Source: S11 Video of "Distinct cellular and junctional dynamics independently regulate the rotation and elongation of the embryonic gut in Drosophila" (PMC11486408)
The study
The authors use live imaging, mutants, organ culture with inhibitors and computer models to study how the epithelial tube of the Drosophila embryonic hindgut changes shape, and how its cells behave meanwhile.

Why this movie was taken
It is the solvent (DMSO) control for a drug experiment with Y-27632, which blocks Rho kinase, an activator of myosin II. The most posterior part of a wild-type late stage 12 embryo, mainly hindgut, was dissected and cultured ex vivo. Grey signal is RedStinger, a nuclear marker expressed in the hindgut epithelium. Green, yellow and blue circles are added marks on nuclei of three central columns, lined up along the anterior-posterior axis at 0 min; each colour is one column. Single panel, anterior on top. Confocal imaging; the focal depth was adjusted at each time point to follow the nuclei. Printed clock 0 to 60 min, 13 frames, 5 min apart. No scale bar in the frames.

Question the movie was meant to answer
Do the marked nuclei change position relative to one another over an hour in control culture, and if so how?

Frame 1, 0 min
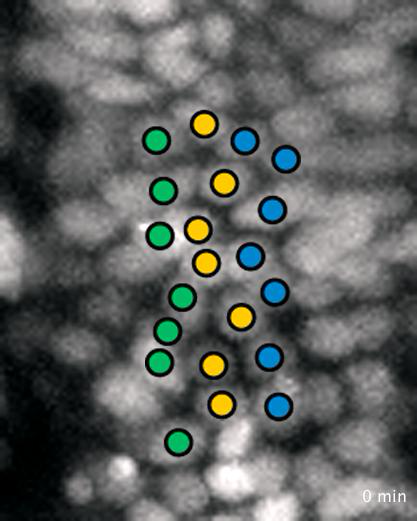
The embryonic hindgut is a tube built from a single layer of epithelial cells around a lumen, later wrapped by visceral muscle. From other work, it first curves symmetrically, then twists about 90° in one consistent direction, becoming left-right asymmetric. This twist has been linked to left-right biased cell shapes and to each cell sliding sideways past the neighbour posterior to it, with over 90% of junctions not remodelled, and isolated wild-type hindguts still rotate in culture [PMC5997448]. Actomyosin tension at cell junctions is a likely contributor: Rho kinase promotes myosin II activity by phosphorylating its regulatory light chain and restraining the phosphatase that reverses this [PMC3378528]. DMSO should leave that pathway working, so this explant provides the baseline for Y-27632.

At the start, the epithelium is a crowded sheet of RedStinger-positive nuclei. Twenty-one are marked, seven per column, running roughly parallel to the anterior-posterior axis. The columns are already staggered and unevenly spaced, with one flanking column's most posterior nucleus set well apart from the rest. Since the columns were chosen for alignment now, the signature of such sliding would be a growing lean: each nucleus displaced sideways from the one posterior to it. Membranes are unlabelled, so nuclei only stand in for cells: nuclear shifts within cells or whole-tissue drift could also displace them. One frame shows no motion yet.

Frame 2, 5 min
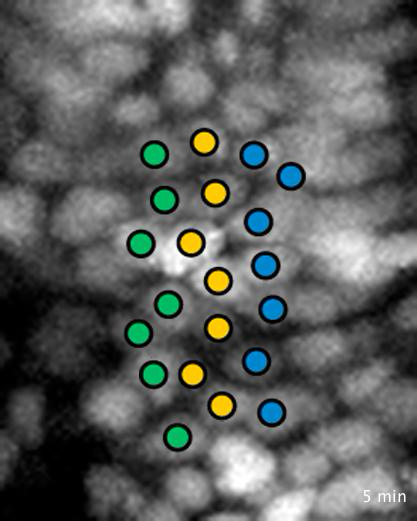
The epithelial nuclei are already shifting against one another after five minutes, but the three columns keep their order and no sustained slide of one column past another is evident. Most marked nuclei move posteriorly together. The anterior ones travel farthest and the most posterior barely move, so each column shortens slightly along the gut axis. That could be mild tissue contraction or settling of the explant, though refocusing on a curved tube could mimic it.

Superimposed on this are uneven sideways moves: several mid-column nuclei in one flanking column swing outward, some central-column nuclei follow them, and others move the opposite way. As a result, some gaps between columns widen while others close. Such local jostling probably combines nuclei repositioning within their cells with small changes in cell shape. The flanking column that swings outward lags the other two posteriorly on average, but the difference is small beside the scatter and needs to persist before it counts as sliding.

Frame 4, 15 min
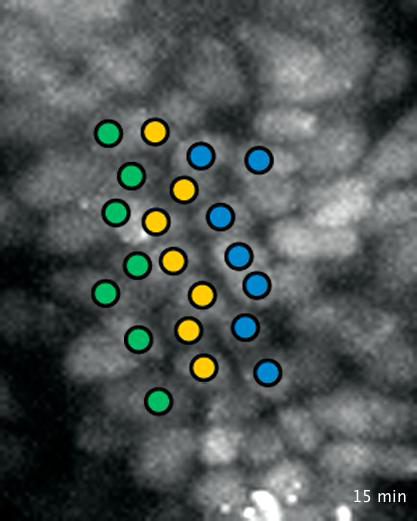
The epithelium now begins to lean: in all three columns the anterior nuclei move sideways farther than the posterior ones, toward the flank ending in the isolated nucleus. The columns go from near-parallel with the gut axis to roughly 8–11° off it, and most of this appears by 10 min, before the flanks are clearly offset. Nuclei are thus being displaced sideways from those posterior to them, as expected of cells sliding past their posterior neighbours.

The whole patch first drifts slightly posteriorly, then swings back anteriorly, so that shared motion says little about cell behaviour. During the swing back, one column also slides past another: the column ending in the isolated nucleus moves anteriorly the most, the central column less and the opposite flank least, so the flanks' most anterior nuclei, level at 5 min, become offset. Rigid rotation that produced this lean would offset the flanks in the opposite sense, so the patch is shearing. Small cell displacements or shape changes, perhaps powered by actomyosin, could do this while preserving most contacts. Column order is kept.

All columns shorten further, most in the lagging flank, without comparable widening. Compaction is possible, but tilt or bending of the tube, with refocusing, could create that shortening and part of the flank offset.

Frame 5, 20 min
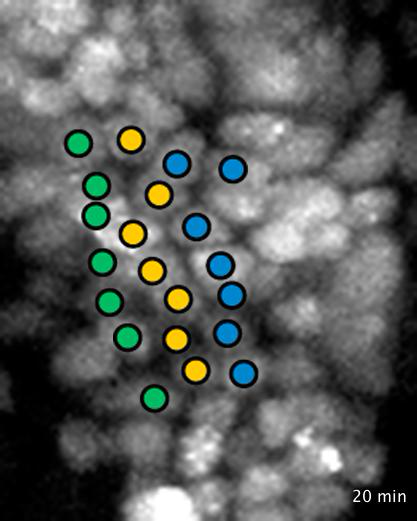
The hindgut epithelium leans further while travelling mostly as one sheet. Nearly all marked nuclei shift sideways together, the anterior ones generally farther than the posterior ones, so the column ending in the isolated nucleus goes from about 8° to 15° off the gut axis and the central one from about 11° to 14°, while the opposite flank keeps its overall tilt. Along the gut axis, that flank and the central column drift posteriorly about equally, while the column ending in the isolated nucleus drifts slightly less. This further column-on-column slide is within the scatter, but rotation large enough to give the lean would have reversed it clearly, so shear fits better.

The clearest local change is in this slower-drifting column: its fourth nucleus swings outward while the fifth barely moves, turning a zigzag into a smoother line. That accounts for part of its added lean. Cells are probably easing into alignment as their shapes or nuclear positions adjust; without membranes, neighbour exchange cannot be judged. All columns shorten slightly again, still without clear widening, so tube tilt, with refocusing, remains a possible contributor.

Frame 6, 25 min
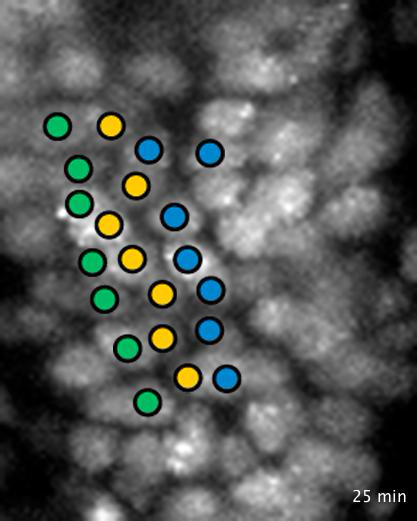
The hindgut sheet pauses its column-on-column slide and instead becomes longer and narrower, while its lean still creeps up. In every column the anterior nuclei move anteriorly while the most posterior ones edge posteriorly, lengthening the columns by nearly a tenth. The anterior nuclei also move farther sideways than the posterior ones, so nuclei keep being displaced from those posterior to them; the columns tilt only 1–2° more because they lengthen at the same time. The column ending in the isolated nucleus moves sideways least and the opposite flank most, so the marked patch narrows by a similar fraction. Average anterior drift is nearly equal; the column ending in the isolated nucleus lags slightly, within the scatter, so the earlier offset neither clearly grows nor collapses.

Cells may be lengthening along the gut axis or packing closer side to side. Locally, the opposite flank's fourth nucleus swings sharply inward, while gaps open between some successive nuclei in the column ending in the isolated nucleus. However, partial unbending of the tube with refocusing could lengthen the view too. This rebound argues against the earlier shortening being steady, irreversible compaction. Column order holds; neighbour exchange remains untestable without membranes.

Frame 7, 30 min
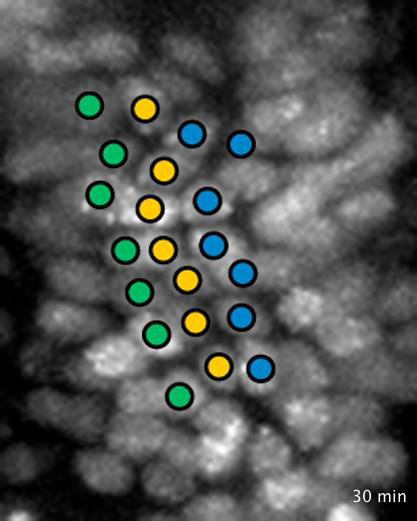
The hindgut epithelium moves almost as a block here. All three columns shift sideways by about a nuclear diameter and anteriorly by less, and unmarked nuclei posterior to them travel similarly, so explant drift or rolling probably accounts for most of it. Average anterior movement differs little between columns, with the column ending in the isolated nucleus again trailing slightly. The earlier offset is therefore retained, but sliding has not clearly resumed.

Within the sheet, real rearrangement is local. The central column's third nucleus shifts farther sideways than its neighbours, while the flanking third nucleus beside it lags. Their gap opens, smoothing one column's zigzag and sharpening the other's. In the opposite flank, the two most anterior nuclei draw together. Cells are probably adjusting shape or nuclear position while keeping their column order.

Columns lengthen slightly again, mostly the one ending in the isolated nucleus, but the patch no longer narrows. That weakens side-to-side packing as a sustained explanation; changing tissue tilt remains possible.

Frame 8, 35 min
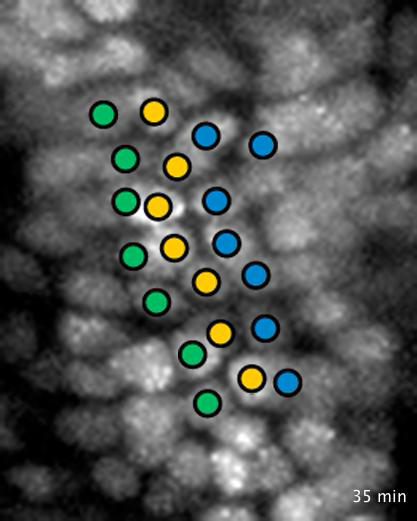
The hindgut sheet skews further this interval, but its columns do not slide further in the earlier direction. All marked nuclei move sideways toward the flank opposite the isolated nucleus, the posterior ones roughly twice as far as the anterior ones, and an unmarked nucleus beside them travels along. That increases the lean. The column ending in the isolated nucleus also drifts posteriorly the most, giving back some of its anterior lead. Rotation or rolling of the explant would produce about this flank-to-flank change, so active reverse sliding is not required.

Within that column, the sixth nucleus outruns its neighbours, swinging inward and posteriorly until it nearly meets the central column's sixth and approaches the isolated nucleus, while the gap behind it widens. Its cell is probably changing shape or repositioning its nucleus; column order holds. The gap between third nuclei that opened by 30 min closes again, and the opposite flank's anterior pair separates, so those earlier changes look like reversible jostling rather than lasting rearrangement.

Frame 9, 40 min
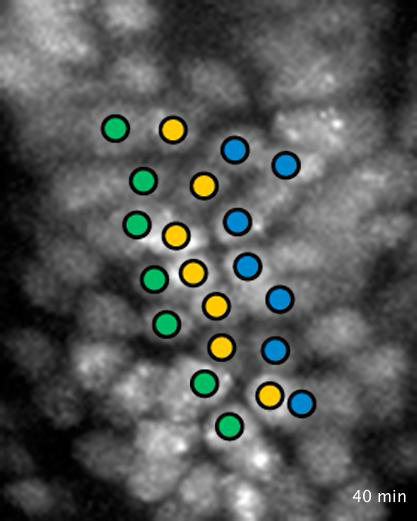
The hindgut sheet again travels mainly as a block, with posterior and sideways drift of well over half a nuclear diameter that unmarked nuclei posterior to the columns appear to share, so explant drift or rolling is the simplest cause. Average posterior movement is nearly equal across columns, so column-on-column sliding has not clearly resumed in either direction. The lean partly relaxes: the central column and the opposite flank straighten by about 3° toward the gut axis, while the column ending in the isolated nucleus keeps its tilt.

Beneath the drift, the two sixth nuclei that had nearly met now shear past each other. The central one hardly moves sideways and lags posteriorly, closing on its column's fifth nucleus while a gap opens to its seventh; the neighbouring flank's sixth moves posteriorly faster than its neighbours. This local slip opposes the earlier slide and probably reflects cell-shape change or nuclear repositioning.

The opposite flank moves farther sideways, especially anteriorly, so the patch widens slightly. That further undermines sustained narrowing, although tube rolling could contribute. Column order still holds.

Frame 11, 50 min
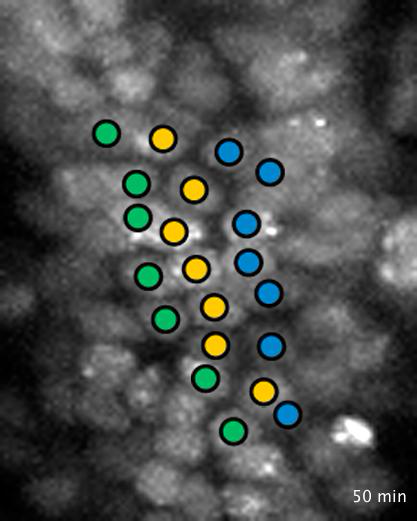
The hindgut epithelium mostly sways as a sheet, first toward the flank opposite the isolated nucleus, then back past its start, which again points to explant drift. Average column offsets change only slightly, in the direction of the earlier slide and within the scatter, so renewed sliding of whole columns is not established.

Local rearrangement is clearer. The opposite flank's most posterior nucleus moves posteriorly around its central-column neighbour, by nearly half a nuclear diameter and mostly in the first five minutes, while the two stay equally far apart. Those cells may be sliding while remaining neighbours, though membranes would be needed to show that. In the same flank, the second and third nuclei swing toward one line, steadily straightening its zigzag. Third nuclei in all three columns shift relative to the second ones, suggesting a shared bend as well as individual shape change.

A very bright body enters near the posterior end and moves much faster than the epithelium. It may be a dying cell or a phagocyte, probably outside the sheet.

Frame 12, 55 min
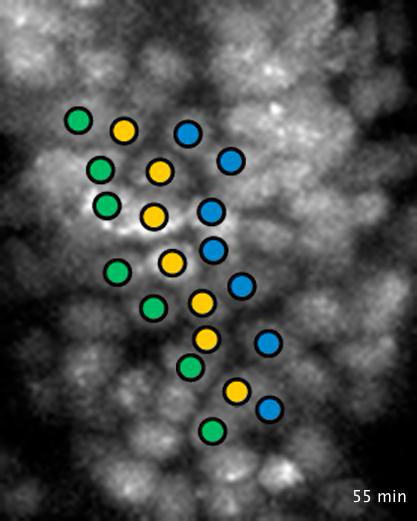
The hindgut epithelium leans clearly further: the anterior nuclei of every column move sideways toward the isolated-nucleus flank roughly twice as far as the posterior ones or more, on top of a shared sway. The lean grows by about 2–3° in two columns and 6° in the opposite flank. The three columns' average anterior movements are nearly identical, so no column slides past another; a rotation giving this much lean would have carried the opposite flank anteriorly, so the sheet is mainly shearing, each nucleus displaced sideways from those posterior to it. Unmarked posterior nuclei shift the same way, so explant drift or rolling probably carries the shared part. The columns also lengthen by about 5%, although changing tissue tilt could contribute.

The sheet also bends. Fifth and sixth nuclei lag sideways in the central column and the isolated-nucleus flank, while the opposite flank's sixth barely moves and its neighbours swing past it, opening a gap behind the fifth. A lag shared across columns suggests flexing of the tissue, with cell-shape or nuclear adjustment exaggerating it in that one cell.

The opposite flank's last nucleus loses part of its posterior lead over its central neighbour, and their spacing widens slightly, weakening the earlier case for lasting sliding there. Column order holds.

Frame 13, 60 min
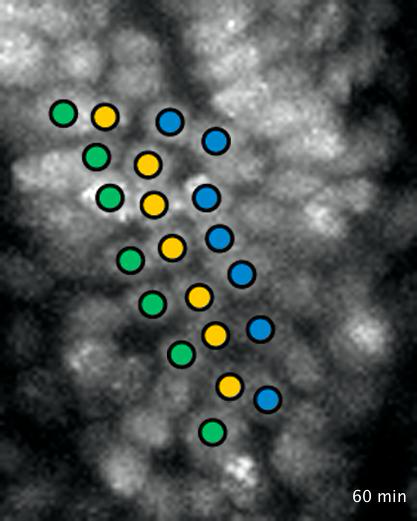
The hindgut epithelium ends the hour leaning more steeply. The most anterior nuclei move sideways toward the isolated-nucleus flank by about half a nuclear diameter or slightly more, while the most posterior ones move little. The opposite flank also drifts anteriorly the most, reversing some of the earlier slide, but a small rotation of the sheet predicts about that much, so active reverse sliding is not needed.

Individual nuclei still shift locally. The isolated-nucleus flank's fourth swings inward against its column, and the central sixth closes on the opposite flank's sixth, probably through cell-shape change or nuclear repositioning.

In 17 of the 18 successive pairs, the more anterior nucleus now lies closer to the isolated-nucleus side than the one posterior to it, against 10 of 18 at the start. That is what a twisting tube with cells slipping sideways past their posterior neighbours would produce, although explant rotation contributes to this last step. Column order survives throughout, so this control rearranges without wholesale mixing; comparison with Y-27632 must show whether that needs Rho kinase.

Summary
The hindgut epithelium can change the shape of a tube by letting cells shear past one another while neighbours stay together. From other work, each cell slides sideways past the neighbour posterior to it, mainly through cell deformation rather than junction remodelling, and isolated guts still twist [PMC5997448]; actomyosin, which DMSO should leave intact, probably helps. At 0 min the three nuclear columns run nearly along the gut axis. The lean starts between 5 and 10 min. By 20 min the columns lean by roughly 16–18°, end to end, their anterior ends displaced toward the flank ending in the isolated nucleus, and that flank has slid anteriorly past the opposite one by less than a nuclear diameter. Lean then changes little to 30 min, is uneven at 50 min, and reaches about 19–25° at 60 min, while more than half of the slide along the gut axis is given back. The columns shorten until 20 min and later lengthen. Much frame-to-frame motion is shared drift. A few steps, such as 30–35 and 55–60 min, fit a small rotation of the sheet, but over the hour the line joining the flanks does not turn with the columns, so net shear explains the lean better. Column order survives.

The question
Yes. The marked nuclei change relative position in a consistent direction: each tends to end up displaced sideways, toward the isolated-nucleus flank, from the nucleus posterior to it, by a little over half a nuclear diameter on average over the hour. This holds for 10 of 18 successive pairs at 0 min, 13 at 20, 14 at 30, 16 at 50 and 17 at 60. The columns tilt without mixing, as expected if cells slide past their neighbours in a twisting tube. The study's movie of wild-type nuclei without drug shows the same direction of lean. In its Y-27632 movie the columns stay within about 5° of the axis and the pairs show no net sideways displacement, so the lean probably needs Rho kinase, although each is a single example. The movie answers clearly for nuclei, best by comparing 0 with 60 min, but only partly for cells: membranes are unlabelled, and refocusing and tube tilt can distort positions.

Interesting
First, the columns shorten by 12–18% by 20 min, then lengthen until they end roughly 6–16% longer than at 0 min along their own lean, with the patch about a tenth narrower. Along the gut axis itself they end nearly unchanged. The Y-27632 explant also shortens early whereas the undrugged wild-type movie does not, so the shortening is probably settling or tilt in culture. The later lengthening and narrowing could be shear plus cell intercalation, which elongates the hindgut without left-right bias in other work [PMC5997448]. Confidence is moderate to low; three-dimensional membrane imaging, measuring cell shape and neighbour exchange, would test it.

Second, zigzag columns become smoother, especially the isolated-nucleus flank and the central column by 60 min. Cells may be aligning under shared tension, or nuclei may be recentring within cells. I am fairly sure of the straightening but not its cause; imaging membranes with nuclei, plus laser cuts of junctions, would separate these.

Third, very bright bodies come and go around the sheet: near the posterior end at 15–20 min, and beside its posterior part at 45–50 min, where one appears to move over a nuclear diameter in five minutes, much faster than the epithelium, and is gone by 55 min. The other DMSO movie shows many such bodies around the explanted gut. They could be dying cells or phagocytes carrying RedStinger-positive debris, probably outside the sheet. Confidence is low; a caspase reporter and a haemocyte marker would identify them.

